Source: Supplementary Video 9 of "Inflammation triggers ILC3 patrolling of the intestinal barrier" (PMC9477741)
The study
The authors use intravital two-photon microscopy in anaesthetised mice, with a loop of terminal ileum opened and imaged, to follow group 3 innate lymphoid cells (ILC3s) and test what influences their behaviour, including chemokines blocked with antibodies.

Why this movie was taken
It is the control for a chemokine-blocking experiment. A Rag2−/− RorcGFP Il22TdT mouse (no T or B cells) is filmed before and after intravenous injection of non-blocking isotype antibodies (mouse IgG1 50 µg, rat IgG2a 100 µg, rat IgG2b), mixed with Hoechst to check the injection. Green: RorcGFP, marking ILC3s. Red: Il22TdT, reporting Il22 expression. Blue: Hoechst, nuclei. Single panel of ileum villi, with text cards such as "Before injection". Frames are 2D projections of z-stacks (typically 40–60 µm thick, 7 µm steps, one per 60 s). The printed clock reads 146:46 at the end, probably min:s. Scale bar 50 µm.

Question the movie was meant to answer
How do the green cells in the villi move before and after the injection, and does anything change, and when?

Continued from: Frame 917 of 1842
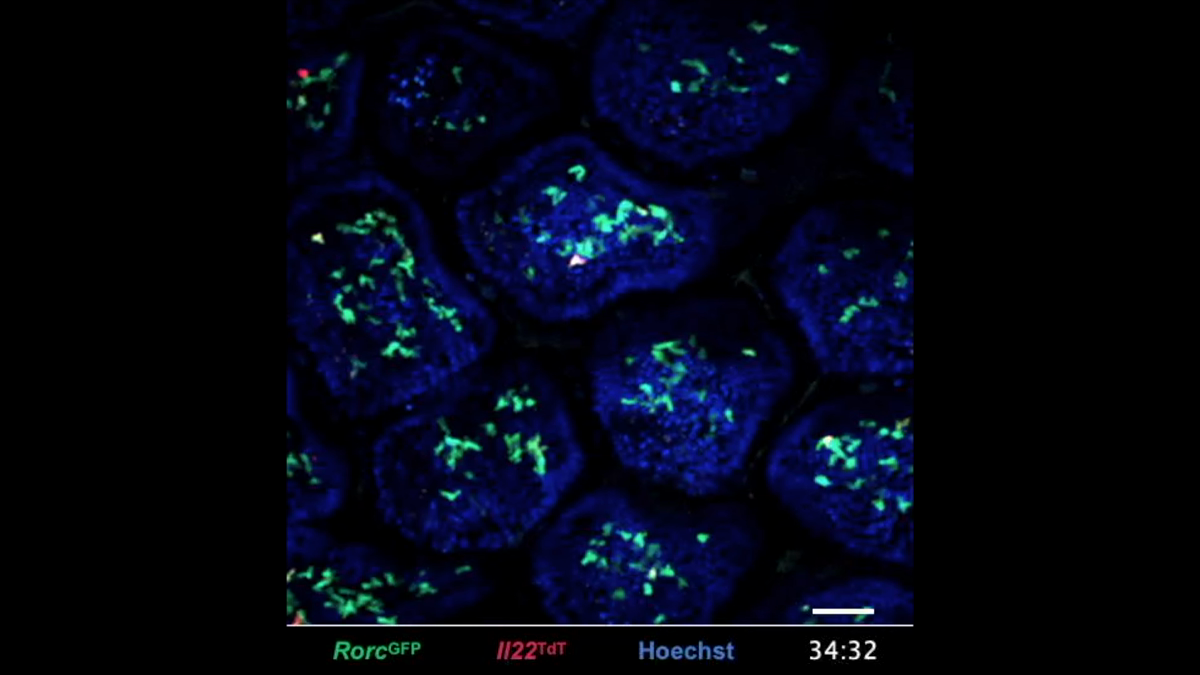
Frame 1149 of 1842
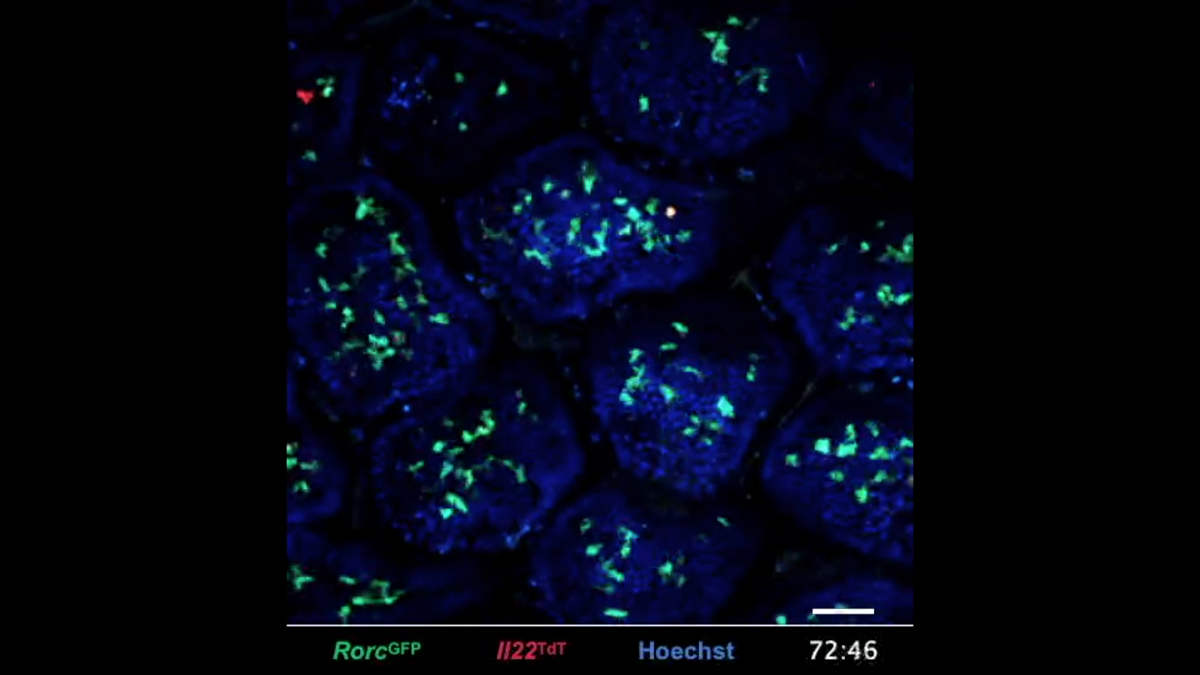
ILC3s patrol throughout the interval to 72:46, so the isotype antibodies have produced no slowing after more than an hour: cells that can be followed still shift about 11 µm in 10 min, much as at baseline. The central villus's Il22TdT cell reverses course and crosses back to the opposite margin, about 65–70 µm in 26 min (roughly 2.5 µm/min), then lingers there until about 69 min and fades. The rounded bright cell near that villus's far end from 71:32 lies some 60 µm away only about two minutes later, so it must be a second reporter, probably arriving from depth. In the large left villus, a GFP-poor reporter crawls inward from the margin at about 2–3 µm/min, stretching as it goes.

Il22TdT appearances still fit movement in depth: the upper left-margin villus loses its bright cell by 40:42 and shows one again by 60:26, while one at the right edge appears and shrinks.

The upper-left villus, whose ILC3s were mobile after injection, now shows only about three GFP cells. They may have crawled or drifted out of the imaged depth; departure from the villus is not excluded.

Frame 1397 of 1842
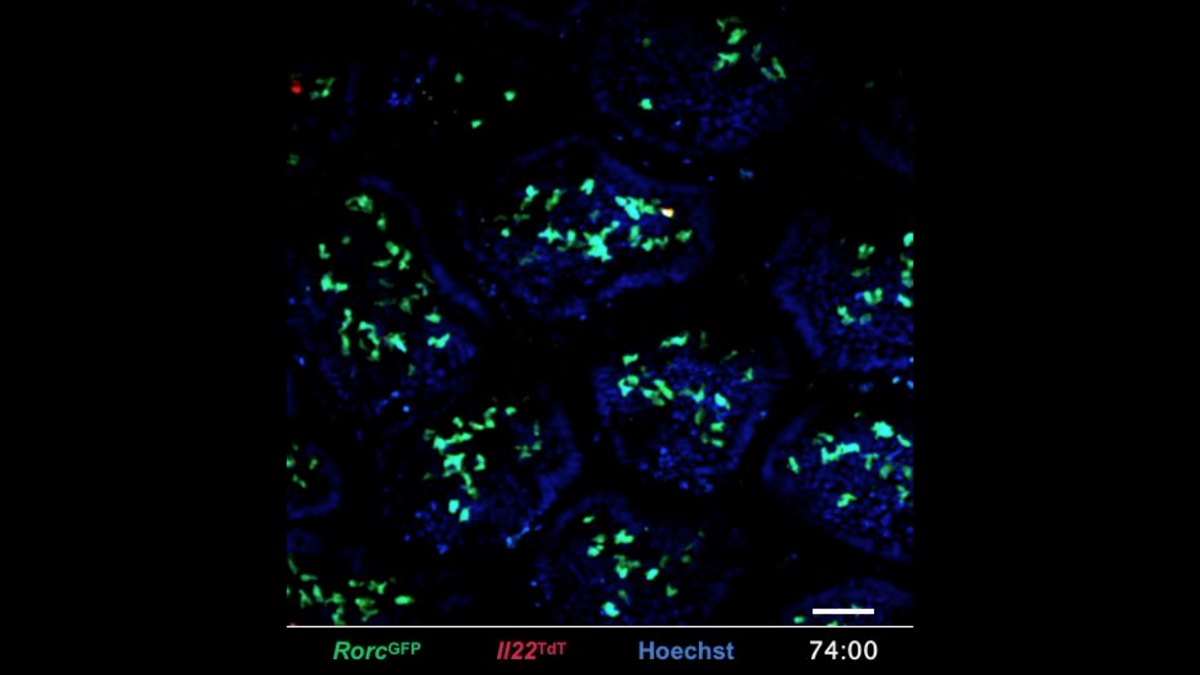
ILC3s enter the late post-injection period still spread through the villus cores, with no sign of arrest. The clock advances only 74 s, but the RorcGFP pattern has changed about as much as it did over three to four minutes within the earlier recording, so the real gap is probably longer than the clock implies, or the imaged depth changed slightly. The villus borders themselves have not moved. The central villus's Il22TdT cell shifts just a few µm but changes from round to elongated, so it is deforming with little displacement.

Two GFP cells in the sparse upper-left villus and the upper left-margin Il22TdT cell appear about 10 µm displaced. Read against the clock this would be 7–9 µm/min, but over a gap of three to four minutes it is about 3 µm/min, the usual pace, so it is no evidence for acceleration.

Il22 reporting stays sparse. Hoechst haze drops throughout while nuclei remain distinct, fitting changed acquisition or display settings better than dye loss; brightness and apparent cell size are therefore not comparable across this break.

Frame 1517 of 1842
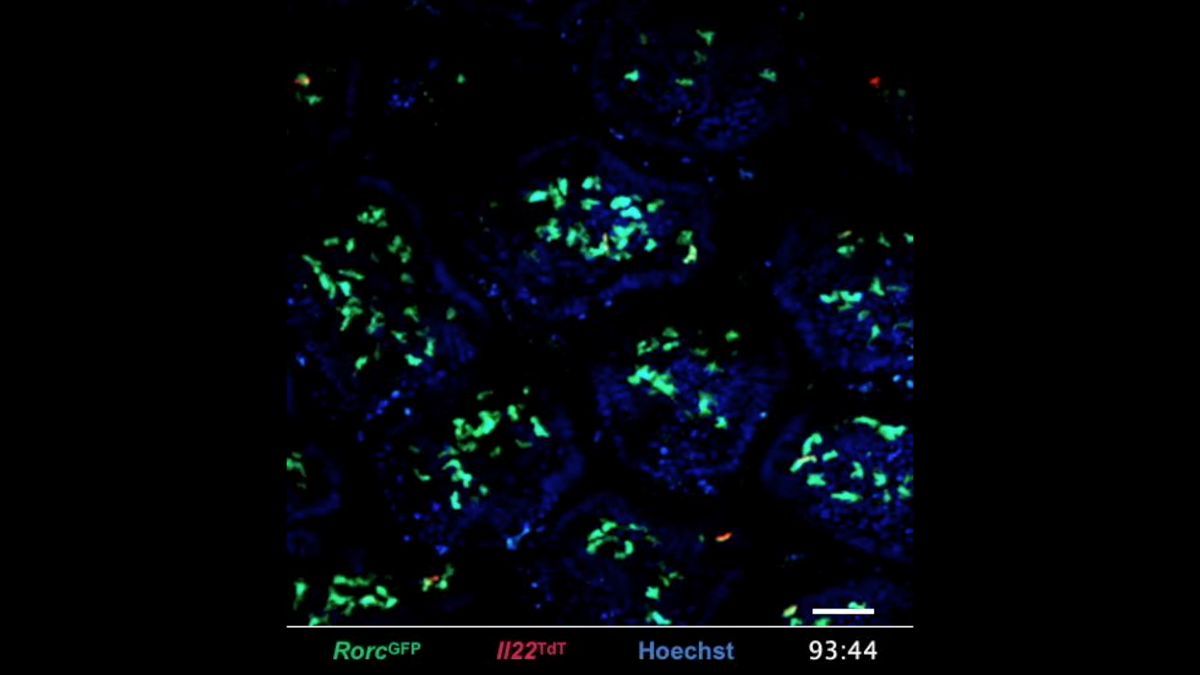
ILC3s keep patrolling past 90 min without arrest, but there is a first hint of slowing: cells that can be followed shift about 8–9 µm in 10 min, against about 10–11 before, and more of them stay within 5 µm. The changed display across the break makes that comparison uncertain.

Reporters still move well. In the central villus, the Il22TdT cell near the tip lingers until about 80 min, then crawls along the margin, about 37 µm in all (net 1.9 µm/min). A second reporter crosses the core in nearly the opposite sense to its outer edge, about 45 µm from 77:42 to 93:44 (2.8 µm/min), so Il22-expressing cells in one villus move independently. Their neighbours form a ring, then gather toward one end and vacate the other, while Hoechst-labelled borders hold still. Motility remains uneven: one ILC3 in the sparse upper-right villus creeps at only about 1.2 µm/min.

More Il22TdT cells are visible by 93:44, including a stretched, GFP-poor one beside the lowest central villus's ILC3 group and another at upper right. Sudden arrival near the edges of groups or the field favours entry from other depths. This late, slow induction is no longer excluded by reporter maturation time, but one snapshot is weak evidence for it.

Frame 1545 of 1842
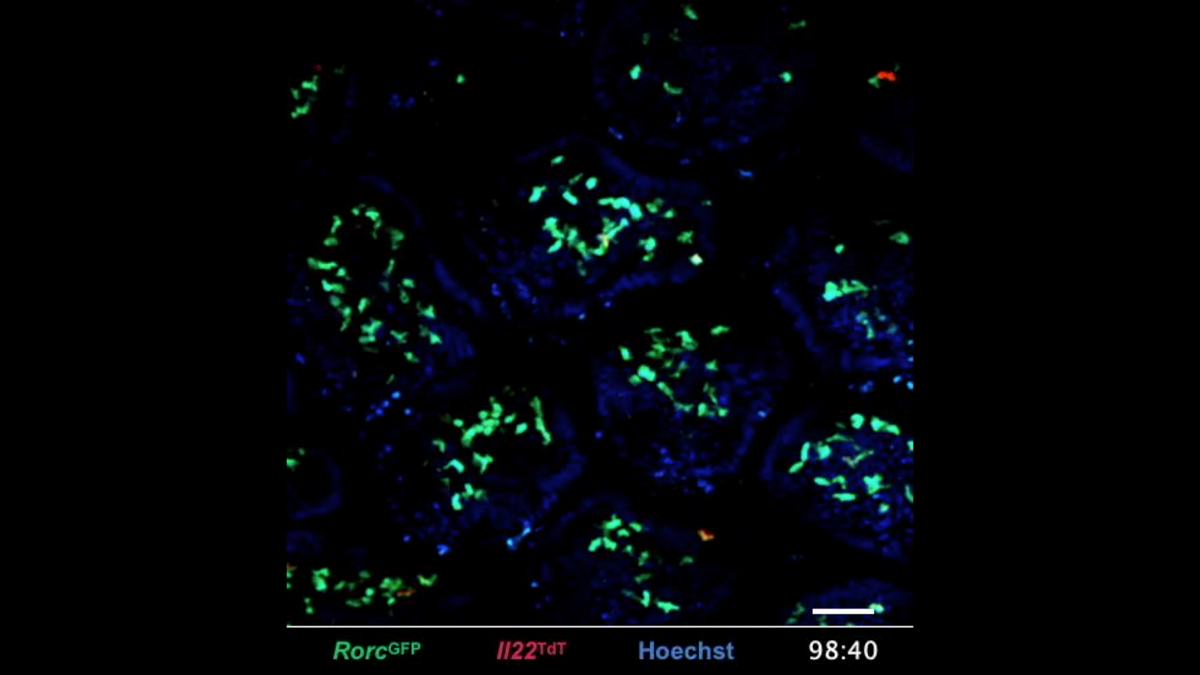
No ILC3-wide arrest appears by 98:40, but more cells now linger than earlier: about half of those that can be followed shift less than 5 µm in five minutes, against roughly a third before. The GFP-poor Il22TdT cell beside the lowest central villus's ILC3 group crawls about 14 µm toward it, mostly before 97:26, then pauses while changing shape. In the central villus, one reporter moves about 9 µm along the margin and rounds up (1.8 µm/min), while the other lengthens almost in place.

ILC3s in the large left villus spread into a ring, and the dense band below and right of centre loosens. Villus borders hold, but fewer Hoechst-labelled core nuclei are visible in several villi; a small depth shift probably explains this and may exaggerate the regrouping.

In the upper-right villus, one ILC3 stays almost in place while another near the top moves roughly 20 µm, so pausing and crawling cells still coexist within a villus.

Il22 reporting still turns over, enlarging at upper right but fading to a dot in the upper left-margin villus, which favours changing depth over widespread induction.

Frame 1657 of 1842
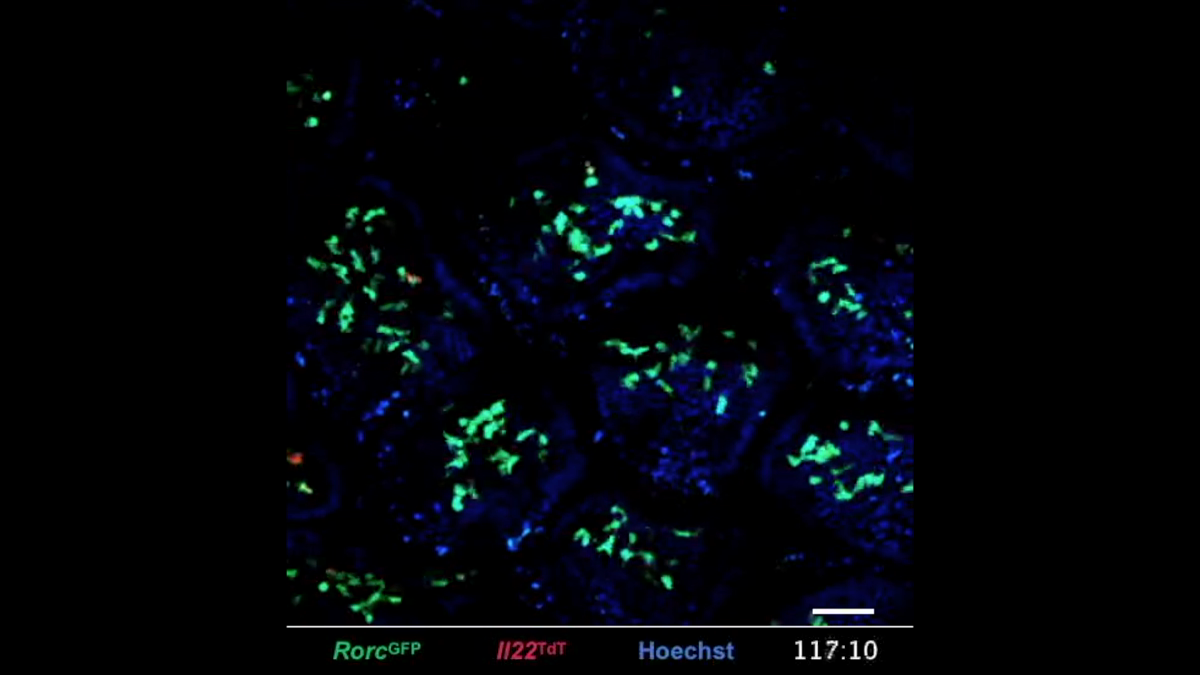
Two Il22TdT cells run fast while the ILC3s around them slow down. Across the field, cells that can be followed now shift only about 5 µm in 10 min, roughly half the earlier distance, and about half stay within 5 µm, so a gradual, partial slowdown has set in even though nothing has arrested outright. Anaesthesia, cumulative light exposure, Hoechst or the opened gut could cause it; this recording cannot separate them from the antibodies.

In the central villus, the Il22TdT cell that was lengthening almost in place crosses the core to the opposite margin, about 60 µm by 113:28 (roughly 4 µm/min). A GFP-poor reporter appears at the large left villus's margin by 108:32, waits there until about 111:00, then stretches into a thin thread and travels about 42 µm by 117:10 (nearly 7 µm/min, if one cell).

ILC3s in the lower-left villus spread into a ring near 107 min, then regather. The last visible GFP cell of the upper-left villus barely moves. Borders hold, arguing against tissue drift, but a few Hoechst-bright spots now appear in the gaps between villi.

Reporters at upper right and beside the lowest central villus disappear by 107:18, as one brightens in the small left-margin villus. This again favours depth changes over widespread Il22 induction.

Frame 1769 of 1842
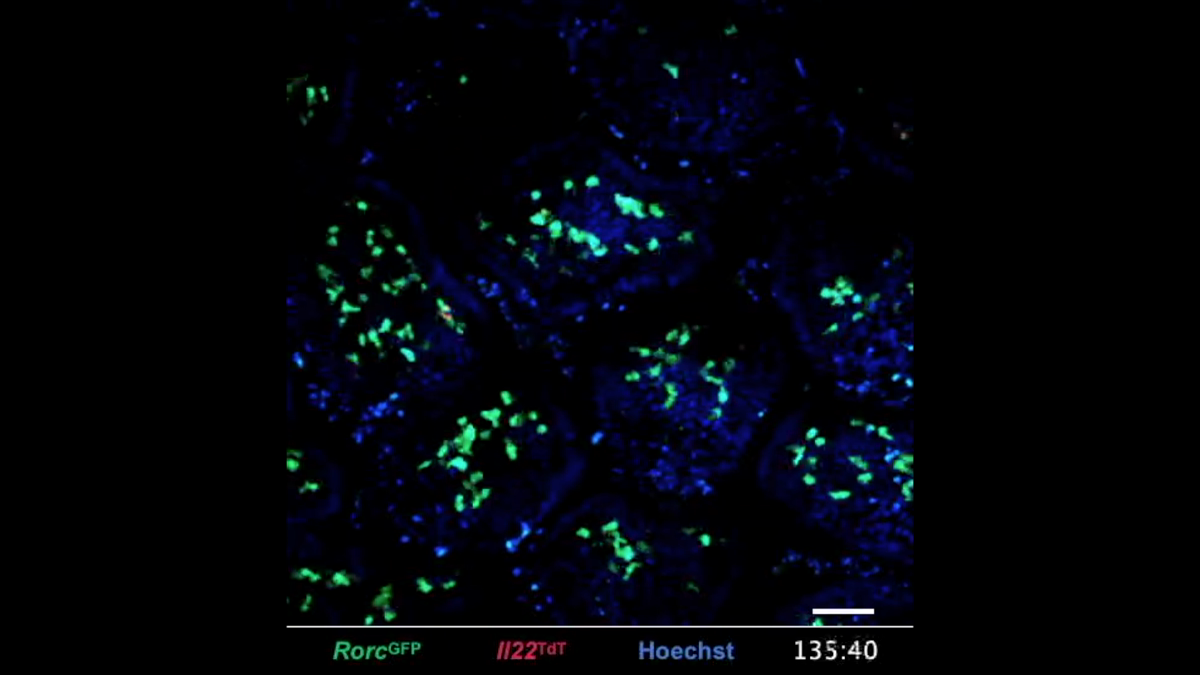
The slowdown persists at 135 min: about half of the ILC3s that can be followed hardly shift in five to ten minutes, and several in the central villus keep the same place throughout while their neighbours rearrange. ILC3s have also become gradually shorter and rounder since about 90 min, which fits cells that extend fewer protrusions, although rounding can also come from viewing a different depth.

Other cells still crawl. The fast run in the large left villus relaxes to the usual pace: its Il22TdT cell keeps going along the core's margin, about 40 µm in 15 min (near 3 µm/min), though it is barely visible at 122:06, and then pauses beside the Hoechst-labelled border. I called this cell GFP-poor, but GFP now overlaps or adjoins it, so it is either an ILC3 or touching one. In the sparse upper-right villus, one ILC3 runs about 45 µm after 122 min (3–3.5 µm/min), and another stays put until about 132 min, then elongates and sets off. The solitary cell of the upper-left villus stays still, arguing against drift.

Hoechst-bright spots keep accumulating in the gaps between villi. The left-margin reporter crawls inward, shrinks and vanishes by 125:48, probably by leaving the imaged depth.

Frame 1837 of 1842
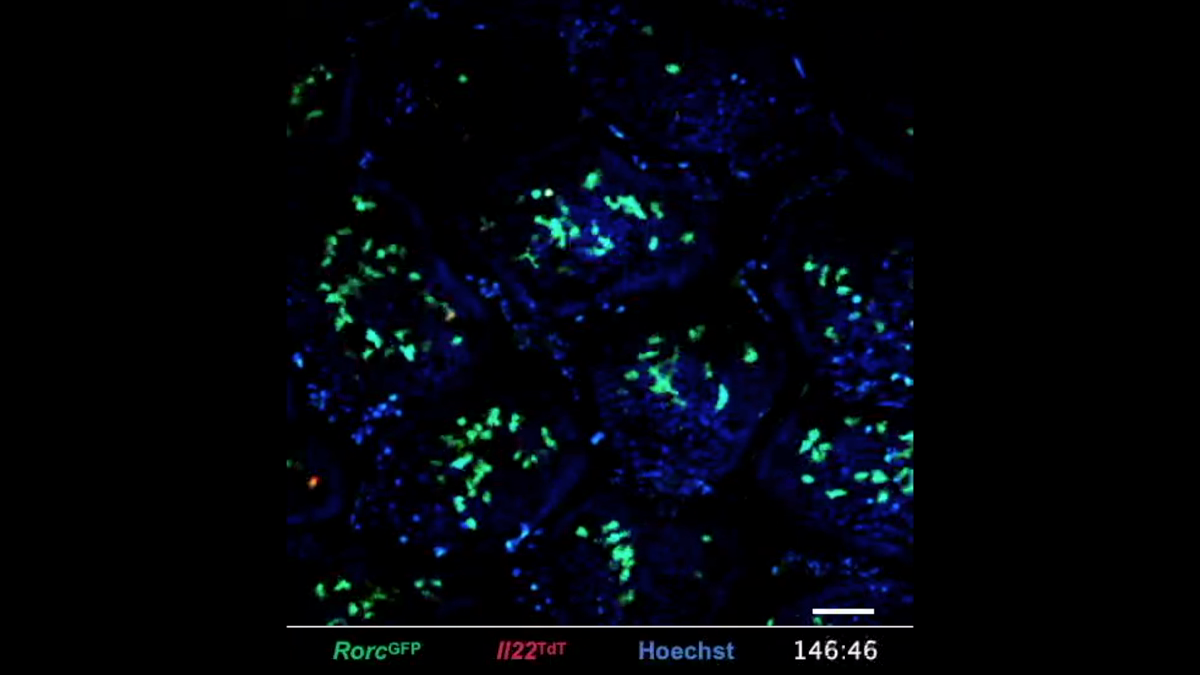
ILC3s end the recording partly slowed: about 60% of those that can be followed shift less than 5 µm in 10 min, against about a quarter at baseline, and the typical shift is nearer 3 than 10 µm. Several rounded cells in the central and lower-left villi keep their places to the end, while a mobile minority carries on patrolling.

That minority still reshapes the groups. A compact group in the upper villus at the right edge disperses into a string around two cells that stay put, ILC3s in the large left villus rearrange into an open ring, and a long, curved ILC3 forms below and right of centre. The large left villus's Il22TdT cell retreats 10–15 µm inward, lingers beside GFP cells until about 144 min, then returns outward at roughly 5 µm/min or a little faster; some of its GFP overlap is probably contact with a neighbour. The central villus's reporter also waits, then moves about 11 µm.

A GFP-poor reporter brightens in the small left-margin villus while its GFP neighbours fade, favouring changed depth over induction. Hoechst-bright spots now lie in many gaps between villi.

Isotype injection is thus followed by no prompt change in pace, but by a gradual partial slowdown after about 90 min, a baseline drift any chemokine-blocking effect must exceed.

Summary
ILC3s patrol the lamina propria core of each ileal villus by stop-and-go crawling that fits amoeboid migration, and a small minority report Il22. Before injection (00:00–about 35 min), RorcGFP cells repeatedly formed rings, bands and clusters, and followed Il22TdT cells averaged about 2.4–3.6 µm/min; only the upper-left villus was almost fixed. The clock then restarted. Hoechst signal outlined the villi from the first post-injection frame, and core nuclei became clearer by about 6 min, showing that the dye had arrived. ILC3s were crawling within 4 min, now including the upper-left villus. For the next hour the cells that could be followed shifted about 11 µm in 10 min, as at baseline (about 10 µm), and reporters crossed the central villus repeatedly at about 2–3 µm/min. After about 90 min the population slowed gradually and partially, to about 5 µm in 10 min by 92–110 min and 3–4 µm at the end, while cells became slightly rounder. Some still ran, one near 7 µm/min at 111–117 min. Visible Il22 reporters stayed sparse and became fewer within the baseline and again after injection, probably through depth, bleaching and display changes.

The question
ILC3s crawl within their own villus cores before and after injection, with pauses, turns and regrouping. The isotypes cause no prompt change in overall pace through 72:46 (frames 241–461 against 705–1149). A change does come later: in frames 1397–1837 the share of followed cells that stay within 5 µm over 10 min rises from about a quarter at baseline to 60%, while villus borders hold. It is not a complete arrest, so "little effect" describes the first hour better than the last. The movie cannot say whether antibody, Hoechst, anaesthesia, light or time caused the slowdown. The companion rat IgG2b isotype movie (Supplementary Video 11) also slows late. In the chemokine-blocking movie (Supplementary Video 8) moves longer than 15 µm in 10 min nearly vanish within the first hour, whereas some persist here to the end. Display changes between recordings, crowding and projection limit exact values. The uppermost villi hold fewer visible ILC3s by 146:46 than at 17:16; changed depth is likely, but local departure is not excluded.

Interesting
First, motility can switch on in one villus: ILC3s of the upper-left villus stayed almost fixed for 36 min, then moved from the first minutes after injection. Restored perfusion, injected fluid or a new focal depth could explain it. Confidence in the change is high, in its cause low; a labelled plasma tracer with 3D tracking would test it.

Second, bright Hoechst-labelled spots accumulate between villi, from almost none before about 100 min to about 40 at 146:46, over the period when ILC3s slow. They could be shed epithelial cells, emigrating leukocytes or stained luminal material, and both changes might reflect deteriorating tissue. I am confident of the timing, not of identity or link; epithelial, neutrophil and death markers, plus an uninjected time control, would help.

Third, some Il22TdT cells appear GFP-poor yet crawl like ILC3s. They could have lowered RORγt, or be other Il22-expressing cells, with tdTomato possibly outlasting active transcription. Confidence is low, since overlap and depth affect both signals; sorting for RORγt, T-bet and Il22 transcripts would separate these.

